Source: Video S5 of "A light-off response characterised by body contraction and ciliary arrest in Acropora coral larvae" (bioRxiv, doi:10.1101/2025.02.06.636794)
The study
The authors test how planula larvae of the reef-building coral Acropora millepora, which have no eyes, behave when light is suddenly dimmed, using free-swimming assays and close-up imaging of tethered larvae.

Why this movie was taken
It looks directly at the locomotor cilia of the ectoderm in one wild-type, unlabelled larva (larva #2, 5 days post fertilisation), held on a glass suction micropipette in seawater at 22 °C and imaged nearer its oral pole. Single panel, differential interference contrast, 40x objective; no fluorescent marker. The larval body is opaque and dark; cilia project about 20 µm from its edge, and only part of the edge is in focus. The label WL means bright white light; RL means dim red-filtered light (>600 nm), switched at about 33 s and kept to the end. Camera gain was raised 4.5x for RL, so image brightness and contrast changes there are not biological. Recorded at 500 fps, shown in real time at 25 fps; clock 0.00 to 125.52 s. Scale bar 50 µm.

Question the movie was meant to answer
How do the cilia behave before and after the light change, and does this vary with time or position along the body edge?

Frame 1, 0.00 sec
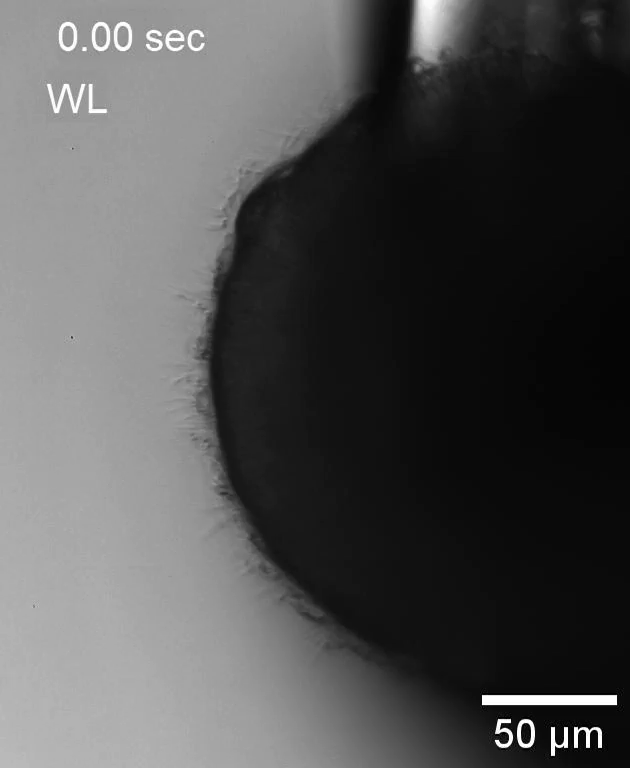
The ectoderm of this *Acropora* planula is its swimming organ. In cnidarian planulae, each ectodermal cell typically carries a single motile cilium, whose dynein-driven bending pushes water along the body, and neighbouring cilia usually beat slightly out of phase as metachronal waves. Because the larva is held on a pipette, that work should move water past the body instead of moving the animal, so changes in ciliary activity can be seen directly.

The larva has no eyes, so any response to dimming would have to begin in dispersed photoreceptive cells, or in the ciliated cells themselves, and reach the axonemes, perhaps through membrane voltage, calcium or cyclic nucleotides. The experiment asks whether losing bright white light changes the beat, and whether cilia all along the edge respond together.

The larva is now in white light, the baseline state. Its cilia form a fringe whose posture varies locally: some tufts stand out almost straight from the surface, while others lie bent close to it, particularly along the flank away from the pipette. This mixture fits cilia caught at different phases of a beat, probably metachronal, but one frame cannot show beating or its frequency, and cilia tilted out of focus would also look short or flattened.

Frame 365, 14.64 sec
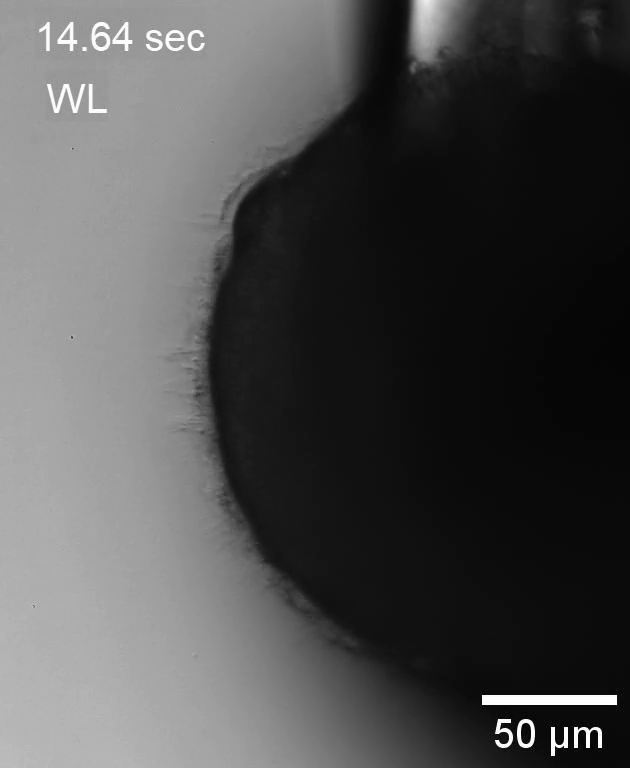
The ciliated ectoderm keeps working through this stretch of steady white light, with no sign of arrest. Erect and flattened cilia keep changing places along the margin: the bulge next to the pipette has cilia standing out at first and later mostly swept along the surface, while straight cilia now project from the middle of the edge. At mid-edge, postures only a quarter of a second apart have little in common. The body outline barely moves, so the ciliary axonemes are changing posture, rather than the body wall contracting.

Upright tufts stand between bent cilia and do not stay in fixed places, which argues against permanently stiff or damaged patches. It does not show metachronal waves, because uncoordinated beating would give the same samples. Planula cilia of the sea anemone *Nematostella* beat at 7-18 Hz [PMC13499137], and at such rates samples this far apart cannot give beat frequency or wave direction. This shifting mixture is the baseline: a light-driven stop should instead hold cilia in one posture across successive moments.

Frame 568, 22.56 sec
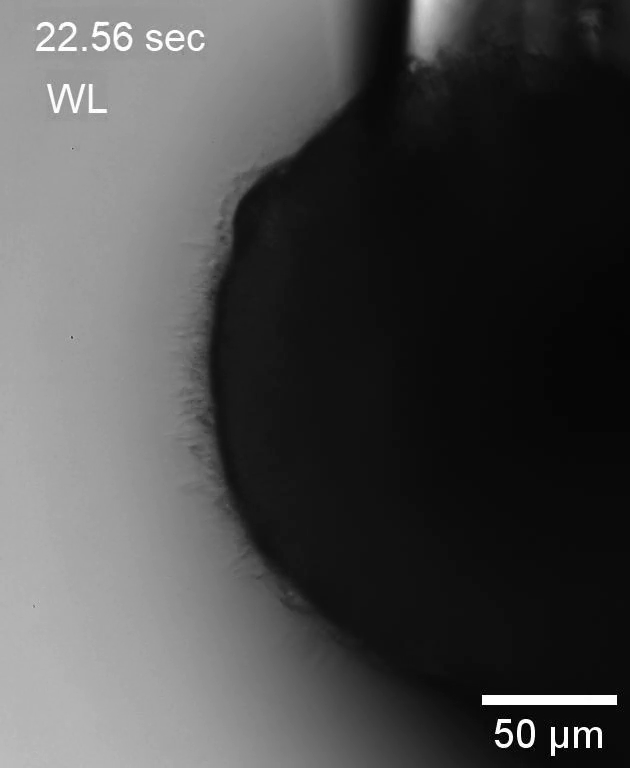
The locomotor cilia are still active in white light, and the ectoderm shows no sustained change of state. Along the mid-edge, erect and slanted cilia replace one another from moment to moment. On the flank away from the pipette, cilia that mostly lay along the surface now include several projecting outward. Because that flank also shows brief projections earlier, this is probably another phase of ongoing beating, not local recruitment. The body margin stays almost fixed, so the axonemes are still doing the moving.

A fine, wavy thread lies in the water beside the larva at 15.84 s and is gone a quarter of a second later. It may be mucus, a shed cilium or a discharged cnidocyte thread. Such a brief passage fits water being driven past the body by the cilia, although the thread could also have left the focal plane.

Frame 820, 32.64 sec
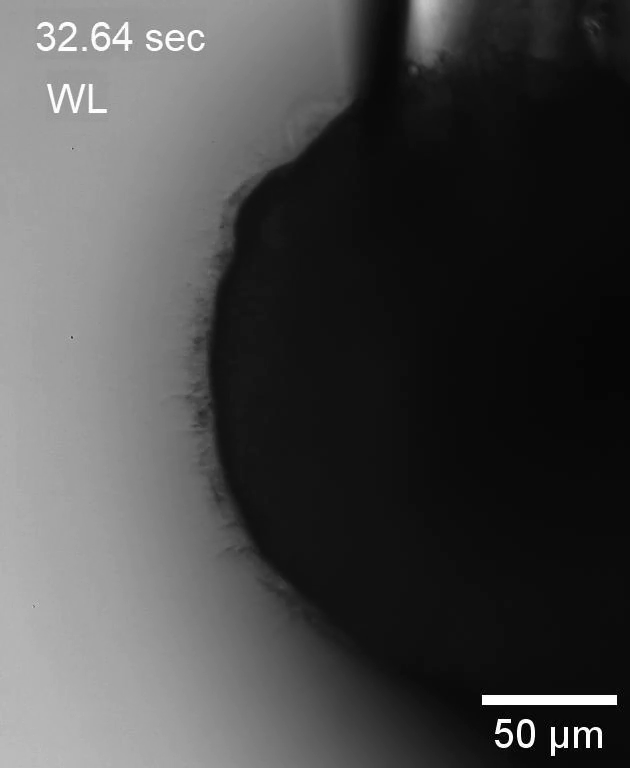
The ectodermal cilia keep beating to the end of the white-light period, with no lasting change in activity before dimming. Along the mid-edge, erect tufts and bent cilia still replace one another, and the fewer upright cilia at 32.64 s are within the variation seen throughout this baseline. The outward-projecting cilia on the flank away from the pipette were transient: by 24.48 s that flank is mostly swept flat, and projections return only in places. This supports ongoing beating there rather than local recruitment.

Between about 25.7 and 27.6 s the body margin blurs and its dent smooths out, the pipette blurs with it, and all of them recover. The larva is briefly viewed at another depth, so this is no shape change or ciliary event.

Cilia on this flank are caught lying along the surface more often than standing out. One possible reason is an asymmetric beat: in many motile cilia the bent recovery stroke lasts longer than the effective stroke, though tilt relative to the focal plane could give the same bias.

A faint, rounded outline beside the ectoderm near the pipette at the end of this period may be mucus or out-of-focus cilia, and does not establish a response.

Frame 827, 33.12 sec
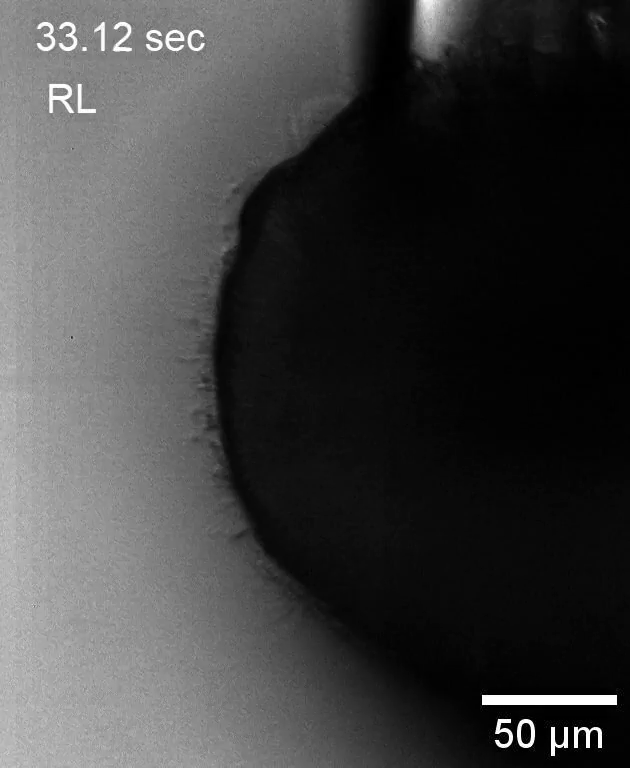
The larva has just lost bright white light, but its ectodermal cilia show no response that can yet be separated from ongoing beating. At most about a quarter of a second into dim red light, straight cilia project from the mid-edge, while others remain bent or slanted toward the flank away from the pipette. Similar mixtures occurred before the switch, and the new camera gain alters how clearly individual cilia show. An arrest would need these postures to hold over the coming moments.

Underneath, blue- and green-absorbing photopigments, if present, would now be catching far fewer photons. Any second-messenger or voltage change must still reach the axonemes, so a short delay would be unsurprising.

The larva and pipette shift together by about 2 µm, more likely a mechanical disturbance at the light change than body contraction. The rounded outline near the pipette has persisted since before dimming, so the switch did not cause it.

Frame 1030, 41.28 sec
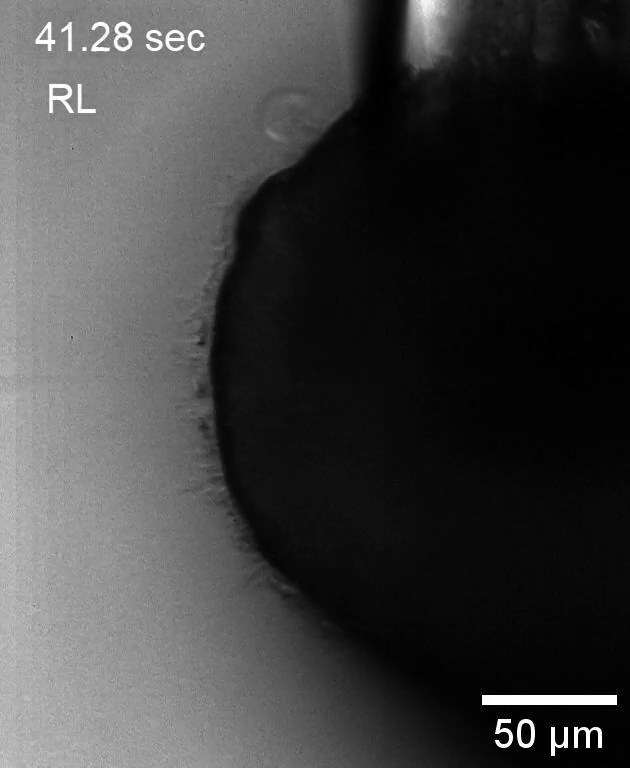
The ectodermal cilia keep moving through the first eight seconds of dim red light, so dimming has not stopped them at once. Along the mid-edge, straight cilia project strongly at 38.40 s, look shorter and more mixed at 39.84 s, and stand out again in new tufts at 41.28 s. Near the pipette and on the far flank, swept and projecting cilia also keep alternating. No stretch holds one posture, although a modest change in beat frequency would be missed at this sampling.

If light loss is being sensed, its signal has probably not yet reached the level that stops dynein-driven bending. In the related *Acropora tenuis*, free larvae began to slow about 10 s after dimming and were slowest at 30-40 s, and only the loss of 400-500 nm light had a significant effect [PMC7572417]. A blue-sensitive pathway acting over tens of seconds is therefore plausible here too.

The body margin softens at 40.80-41.04 s and the dent near the pipette looks shallower, but the pipette image changes with them, so this is a focus disturbance rather than body-wall relaxation. The rounded outline beside the dent, which predates dimming, also changes clarity with focus.

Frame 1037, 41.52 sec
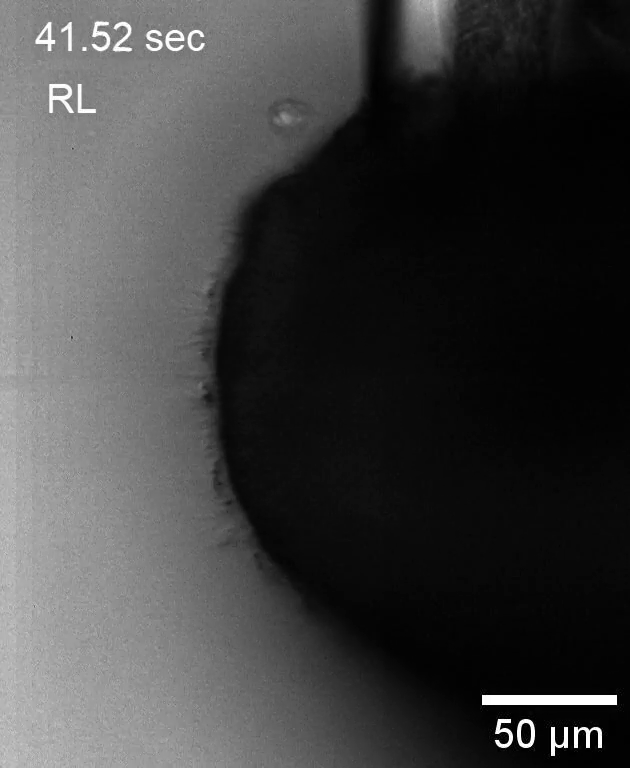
The ectoderm shows no identifiable light response over this quarter-second, because the larva is now being viewed at a different depth. The body margin softens and seems to retreat by about 1-3 µm, the pipette wall blurs while moving less than 1 µm, and the rounded object beside the ectoderm changes from a broad ring to a compact bright spot. A change of focus explains all of these together. Body-wall contraction would not blur the pipette or change the object's appearance.

The cilia now in view are therefore probably a partly different set. Some still project from the mid-edge and a tuft stands out on the far flank, while those near the pipette look short and slanted. These differences cannot be read as stopping or reorienting, so any test for arrest has to allow for this change of plane.

The object near the pipette has probably not shrunk.

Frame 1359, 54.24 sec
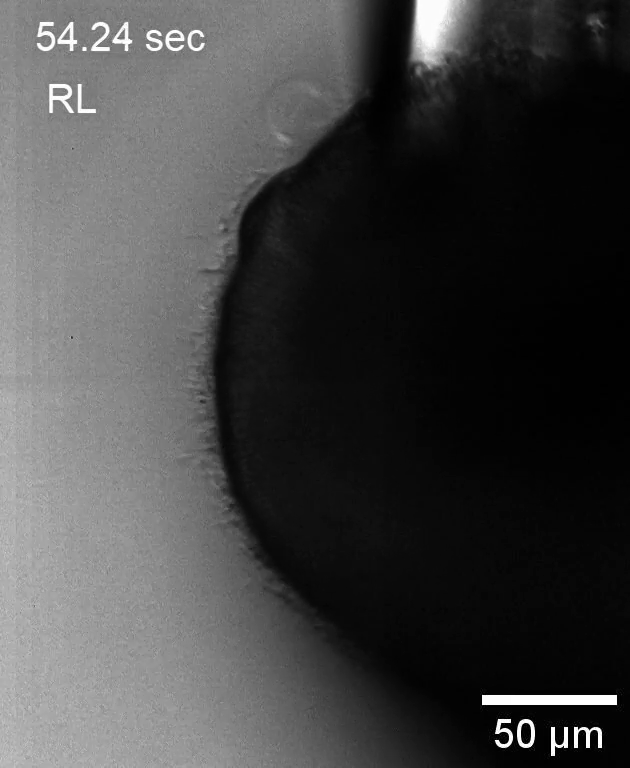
The ectodermal cilia are still changing posture about 21 s after dimming, so bright-light loss has not yet produced a lasting stop along this edge. Focus is restored by 42.24 s and then drifts only slowly. Straight cilia line the mid-edge at 43.68 s, then look more slanted by 48.00 s. They reach far out again at 49.92 s and are short and mixed at 54.24 s. Cilia on the bulge next to the pipette lie along the surface at 48.00 s, project at 49.92 s and are largely swept again by 52.08 s, while the far flank also alternates. In all three regions the change between moments a quarter of a second apart is about as large as just after dimming. Dynein-driven bending therefore very probably continues everywhere, although a modest slowing would be missed.

If a light-loss signal is building, it remains below the level for sustained arrest, which still fits a slow pathway.

The rounded object is a broad ring again and the dent near the pipette has sharpened with the return of focus.

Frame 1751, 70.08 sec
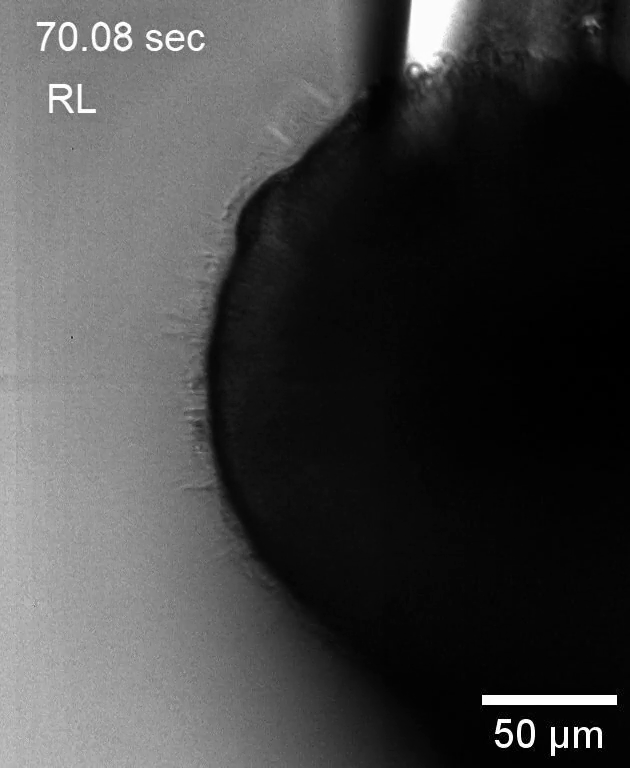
The ectodermal cilia remain motile about 37 s after dimming, and no region has yet settled into a sustained arrest. Along the mid-edge, straight cilia reach well out at 56.88 s, look shorter and more slanted at 59.52 s, project in tufts again by 62.16 s, and stand out in sharp, separate groups at 70.08 s. On the far flank, cilia lie along the surface at 56.88 and 62.16 s, a small tuft stands up at 67.44 s, and several project at 70.08 s. Dynein-driven bending therefore probably continues, still consistent with a slow light-loss pathway. The crisp, upright mid-edge cilia now could be slowed or briefly paused, but baseline samples looked similar, so only persistence would show arrest.

The body edge and the pipette move sideways together by about 2 µm, so the whole preparation drifts and the larva does not change shape. The rounded object gradually becomes two short streaks, favouring drift or rotation over a ciliary response.

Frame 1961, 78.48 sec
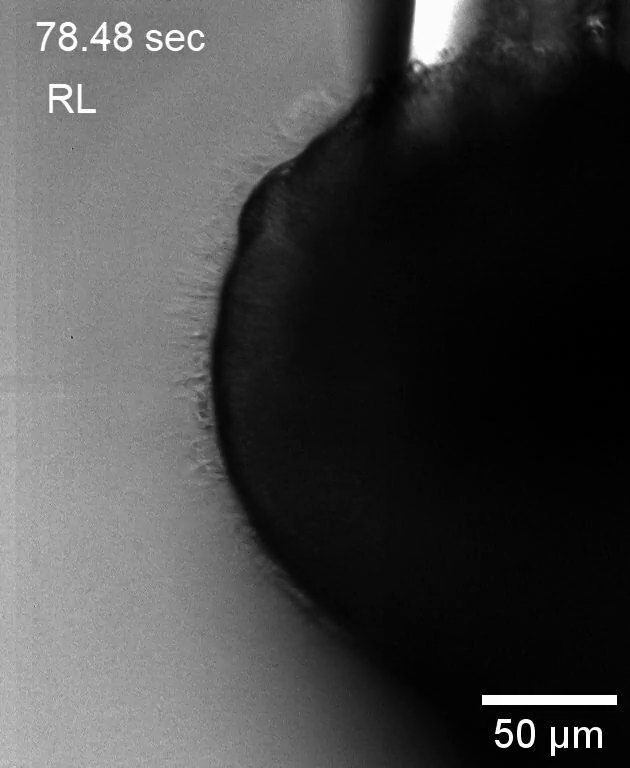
The larval ectoderm begins to respond about 44-45 s after dimming: cilia next to the pipette probably stop, and the body starts to change shape. Until about 76 s the mid-edge cilia still alternate between straight tufts and shorter, bent groups. By 77.04 s more cilia stand out next to the pipette. From about 77.5-78 s those over the bulge and upper mid-edge line up outstretched and change much less from one quarter-second to the next, and at 78.48 s a nearly continuous fringe runs over them. Earlier samples had upright tufts separated by bent cilia, so many axonemes here are slowing or pausing in a similar extended posture, although one second is a short hold.

The far flank differs: its cilia still change posture and mostly lie along the surface at 78.48 s. If this is a response, it starts regionally, perhaps because the light-loss signal or ciliary sensitivity varies along the ectoderm.

The body outline moves at the same time. From about 76.5-77.5 s the flank margin draws inward by about 3-4 µm while the margin next to the pipette begins to bulge outward, and the pipette moves less than 1 µm. Opposite movements cannot come from a shift of the whole preparation, so this probably marks the onset of a body contraction, with tilt on the pipette as the alternative.

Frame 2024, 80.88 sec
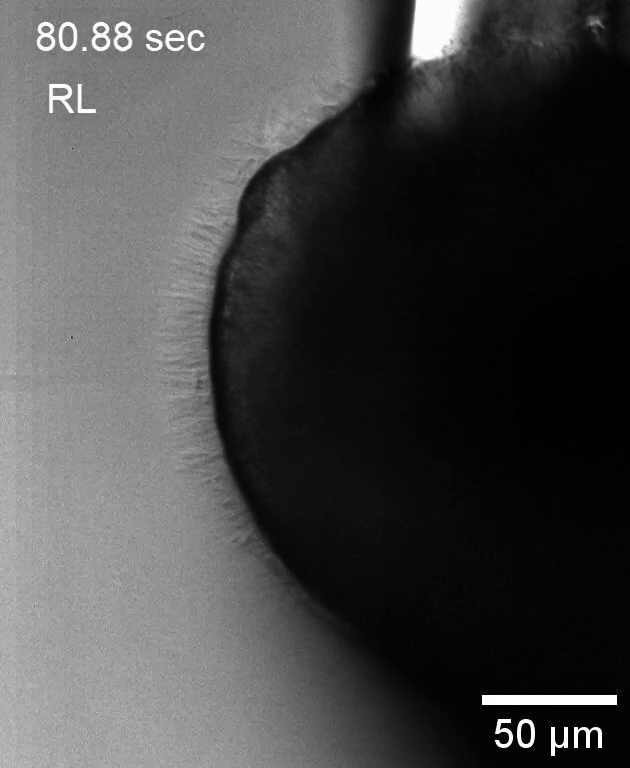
The ectodermal cilia are now probably arresting, about 45-48 s after dimming, and the arrest is spreading along the body edge. The fringe near the pipette passes the persistence test: cilia over the bulge and upper mid-edge stay outstretched in every sample from 78.72 to 80.88 s, which makes a chance alignment of beating cilia unlikely. The lower mid-edge, bent and tangled at 78.72 s, straightens progressively by 80.16 s, so the upright stretch gains roughly 60-80 µm in about 2.4 s, near 30 µm/s.

The far flank still changes posture, with projecting cilia at 79.68 s and swept ones at 80.16 s, so dynein-driven bending probably continues there.

The body changes shape as the arrest spreads. The margin by the pipette has bulged outward by about 5 µm and the flank margin has drawn in by about 6-7 µm since 76 s, while the pipette stays within 0.5 µm over this interval, and the ectoderm begins to transmit more light. Muscular contraction or rounding of the tethered larva would do this; another tethered larva of this study shortens into a ball after dimming. The margin also sharpens, so focus is changing too, but refocusing alone would not make cilia stop alternating.

This spread looks slow for an electrical impulse. Neighbouring cells may instead cross a calcium or cyclic-nucleotide threshold at different times, or a signal may diffuse between them. Very slow or small-amplitude beating within the fringe remains possible.

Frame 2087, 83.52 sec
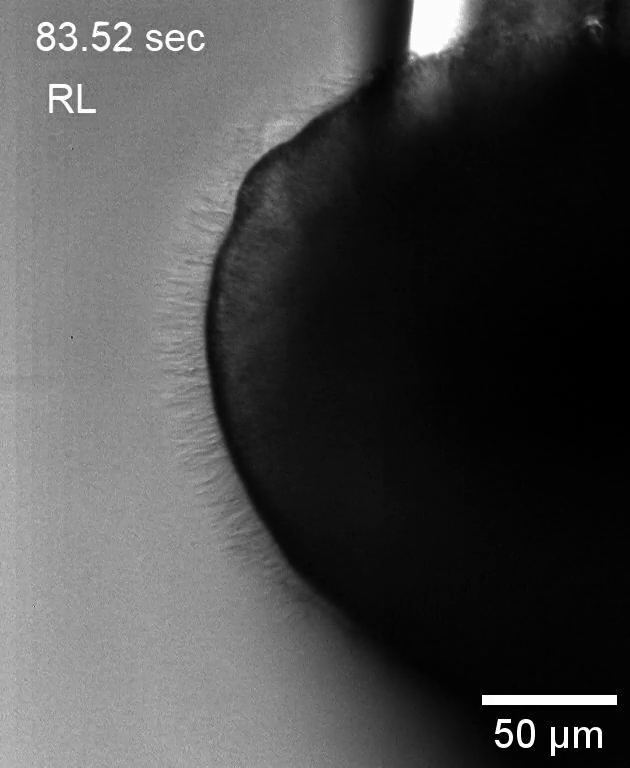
The ciliary arrest is now probably spreading onto the far flank, so by about 50 s after dimming it holds the mid-edge and the nearer flank. Mid-edge cilia stay outstretched in every sample, extending their hold to 3-5 s. On the flank, bent and tangled cilia straighten in order away from the pipette: at 82.08 s the nearer ones stand out while those farther along still lie against the surface, and by 83.52 s a few tens of micrometres of the visible flank still hold short, bent cilia. The farthest upright cilia have only just straightened, so their arrest still needs persistence.

The upright front advances roughly 30 µm in 2.6 s, near 12 µm/s, slower than over the mid-edge. Calcium waves pass between cells in another epithelium, the mouse cochlea, at about 1-7 µm/s [PMC6312409], so a cell-to-cell signal of this general kind is plausible, but graded sensitivity to light loss could produce the same sequence without any travelling signal. The cilia stop extended rather than flattened, suggesting that axonemal bending is halted at a preferred position in the beat.

The body keeps contracting or rounding: the margin by the pipette has now moved out by about 7-8 µm and the flank margin in by about 8 µm, and the ectoderm transmits nearly twice as much light as before 78 s.

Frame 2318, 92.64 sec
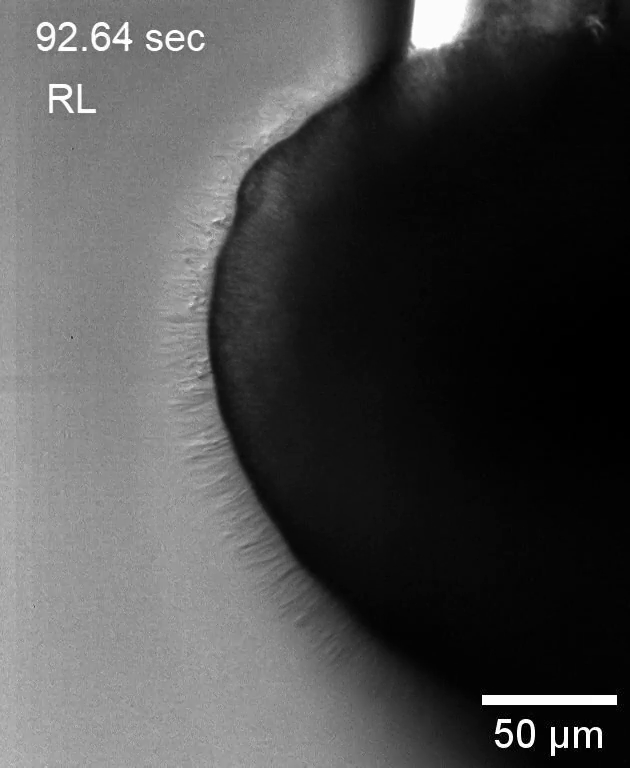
The arrest has now reached the outer flank. Cilia that were bent and tangled there at 83.52 s straighten progressively, and by 88.08 s they stand out about 25-35 µm farther along and largely hold that posture through 92.64 s. The arrest edge therefore advanced at roughly 6-8 µm/s, slower again than before. A front that keeps slowing resembles a diffusing signal more than a self-renewing wave, although graded sensitivity would also fit.

The ectoderm near the pipette, where arrest appeared first, is losing its extended fringe. From about 85-86 s, cilia over the bulge look shorter and more bent and again differ from one quarter-second to the next, and the upper mid-edge follows at about 86-88 s, mixing straight cilia with compact dots near the surface, possibly curled or end-on cilia. By about 88-90 s these regions change about as much between samples as they did before arrest. Beating has therefore probably restarted after only about 7 s, as if a transient inhibitory signal were passing along the edge. In *Platynereis* larvae cilia stay closed while their calcium rises and restart when it begins to fall [PMC7017327], one way such a short stop could end by itself.

The body reaches its new shape at about the same time: the margin by the pipette settles about 8-9 µm farther out, the flank about 10 µm farther in, and the ectoderm is most translucent near 88 s. The pipette moves by only about 1-1.5 µm, so neither change is a shift of the whole preparation.

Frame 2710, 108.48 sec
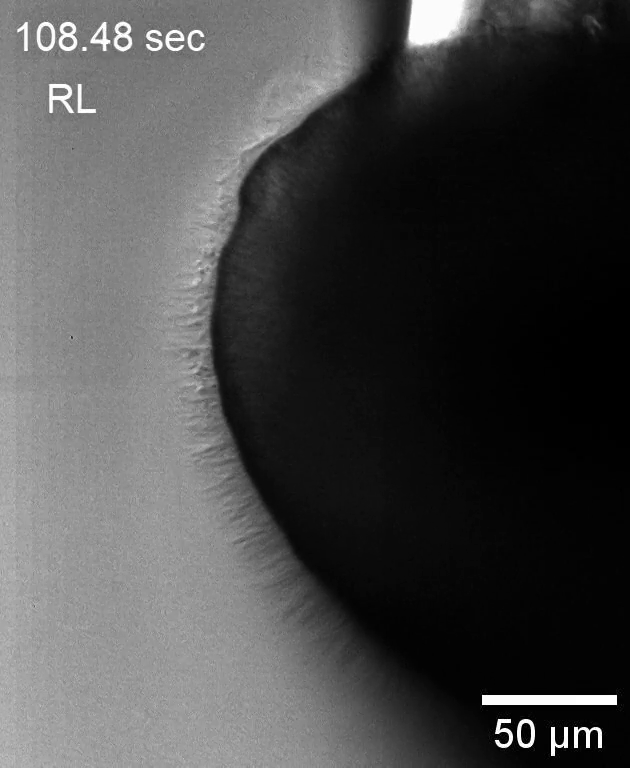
Ciliary beating has resumed from near the pipette to the mid-edge, while the far flank stays arrested. Over the shoulder and bulge, cilia project at 95.28 and 100.56 s, look shorter and more mixed at 103.20 s, and lie swept along the surface at 105.84 and 108.48 s. This alternation is what recovery required, and relaxation or defocus alone would not readily produce it. At the mid-edge, straight cilia stand among compact dots that change position between samples, and postures a quarter of a second apart differ at least as much as before the arrest. The dots are therefore more likely curled, moving cilia than trapped mucus, and beating there has very probably returned too, though its frequency is unknown.

On the far flank, a largely parallel, outstretched fringe persists in every sample, with only small changes in slant and clumping. The border between the two states lies at the lower mid-edge, where cilia change only partly.

Recovery occurs under unchanged red light, suggesting adaptation or decay of the inhibitory signal; free *A. tenuis* larvae likewise resume swimming after dimming [PMC7572417]. The bulge and mid-edge held for only about 7 s each, the flank for at least 20 s, so a passing signal would need region-dependent duration, perhaps through different clearance or sensitivity.

The ectoderm loses part of its extra translucency, but the body outline keeps its contracted shape.

